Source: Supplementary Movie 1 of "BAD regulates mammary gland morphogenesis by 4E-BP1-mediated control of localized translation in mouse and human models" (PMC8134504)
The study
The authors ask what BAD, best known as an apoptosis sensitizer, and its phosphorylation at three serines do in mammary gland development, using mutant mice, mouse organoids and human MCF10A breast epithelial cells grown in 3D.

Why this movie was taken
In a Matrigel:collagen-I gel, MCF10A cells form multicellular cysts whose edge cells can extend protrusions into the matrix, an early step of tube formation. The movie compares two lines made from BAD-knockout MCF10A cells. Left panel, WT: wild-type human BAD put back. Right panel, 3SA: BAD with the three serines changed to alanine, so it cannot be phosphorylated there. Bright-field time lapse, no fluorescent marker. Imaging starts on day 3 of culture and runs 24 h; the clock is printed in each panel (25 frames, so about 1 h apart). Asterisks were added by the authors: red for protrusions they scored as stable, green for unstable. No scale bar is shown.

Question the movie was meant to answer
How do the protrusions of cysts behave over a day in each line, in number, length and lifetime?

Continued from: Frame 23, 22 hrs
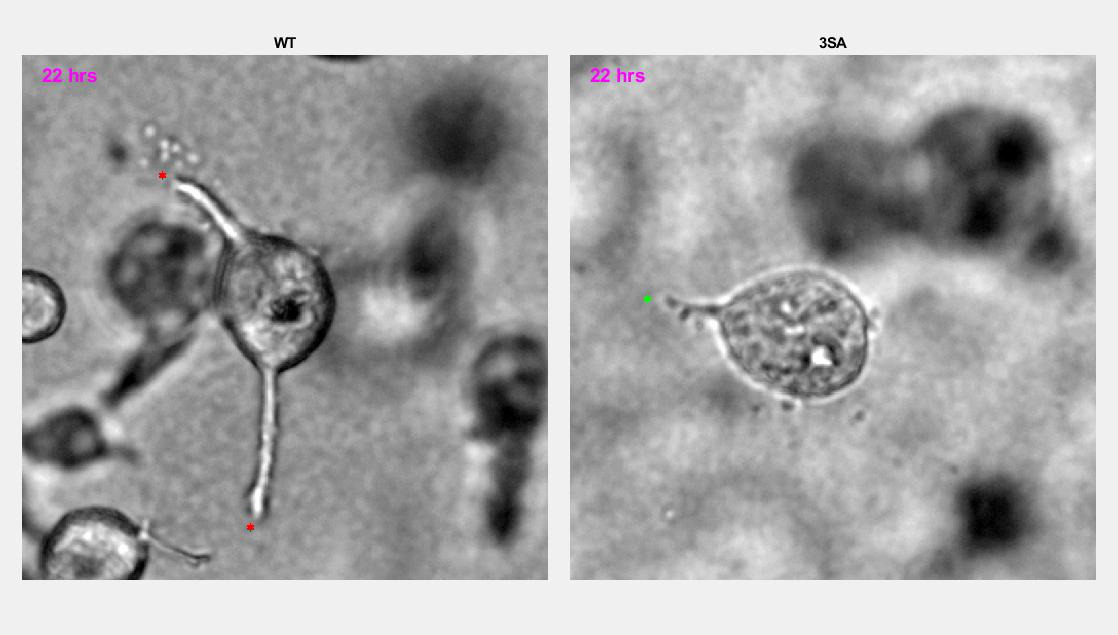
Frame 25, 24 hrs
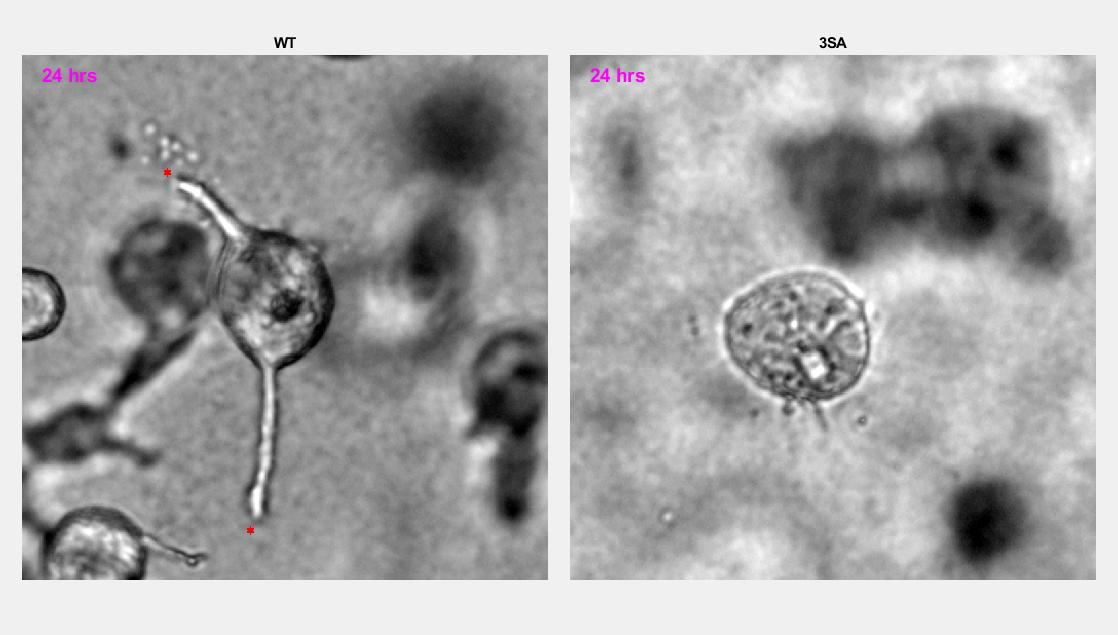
The 3SA cyst withdraws its last substantial protrusion, so the growth burst at 21 h did not secure lasting anchorage. By 23 h the forked tip has become one straight shaft, roughly a third shorter; by 24 h the shaft is gone, leaving small specks in the gel near its path, perhaps shed membrane. This empties a site that had been occupied in every frame since 04 h. Its tip probably lost grip while actomyosin pulled it in, since the cyst rounds up where it had tapered, although a fast focus change could hide a remnant. A fine new projection appears on the lower edge, so initiation continues. The bright internal space persists and elongates slightly, which favours a small lumen without proving one, and the cyst remains intact.

The WT cyst keeps both shafts almost unchanged, while a neighbouring cell or cyst spreads and lengthens its process. Over the day, this pair differs most in how long a protrusion holds its length, and in the length reached, rather than in ability to initiate or to keep a site occupied. That fits a role for BAD phosphorylation in maintaining protrusions, but one cyst per line cannot establish it.

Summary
MCF10A cysts explore their matrix by pushing out thin protrusions, probably through actin assembly, and keeping those that grip the matrix well enough to resist retraction. Other work on breast acini also links protrusion stability to matrix adhesion (PMC8394122). The WT cyst starts with three outgrowths and loses one by 2 h. Its other two persist but not passively: the lower shaft shrinks to a stub by 6 h, regrows with a forked tip by 8 h and exceeds a cyst diameter by 9 h. From 10 to 24 h both shafts are held with only slight shortening, about a tenth for the lower one, suggesting anchorage balanced against contractile pull.

The 3SA cyst begins bare at 0 h, starts protrusions by 1 h and keeps starting them all day. Its longer ones reach a third to about half a cyst diameter, at 6 h, 11–13 h and 21–22 h, then shrink or vanish. The first and last of these arise at one site that is occupied from 4 to 23 h, mostly as a stub. By 24 h only a fine new projection remains. The cyst stays intact and often tapers toward protrusions, so it probably has some grip on the gel.

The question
Partly answered. The WT cyst carries few protrusions, mostly two; they are long, up to more than a cyst diameter, and last all day (0, 10, 16 and 24 h), although the lower is nearly lost at 6 h. The 3SA cyst carries none to four at once (0 and 11–14 h); they reach about half a diameter at most. Most last one to a few hours, and even its one lasting site does not hold a length (6, 13, 22 and 24 h). The contrast is therefore in length and in how long that length is held, not in initiation. In the paper's companion movies, the untreated and control-shRNA pairs are scored the same way, with persistent protrusions only in WT, but these are chosen examples. One in-focus cyst per line here, hourly sampling and a single focal plane cannot establish a line-wide effect, and some WT neighbours also retract. The movie shows no mechanism.

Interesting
First, the WT lower shaft regrows from the stub it had shrunk to (6–10 h), from the same base but about a shaft width beside its old path. A small body lies on the vacated path at 4–7 h, and similar specks remain where 3SA projections were lost. Retraction may leave a primed base or shed membrane; the bodies beyond the WT upper tip do not bear on this, as they were there at 0 h. Regrowth is clear; the cause is a guess. Image labelled collagen, membrane and actin, and sever shafts by laser to see whether regrowth follows the old path.

Second, the WT shafts hold their length for 14 h with little growth, while the 3SA site occupied for about 19 h repeatedly grows and shrinks. Keeping a site, extending from it and holding length may therefore be separate steps. I am fairly confident of both patterns. Inhibit myosin, Arp2/3 or microtubules after 10 h, and measure tip adhesions and tension.

Third, the 3SA cyst outline widens by about a fifth over the day, against roughly a tenth for WT, and gains a bright internal space, without visible fragmentation. This suggests growth or lumen formation rather than widespread death, but I am unsure because focus shifts. In a companion movie, a 3SA cyst given the caspase inhibitor z-VAD-fmk still has only protrusions scored unstable, which also argues against cell death as the cause. Confocal volumes with nuclear, polarity and cleaved-caspase-3 markers would test it.

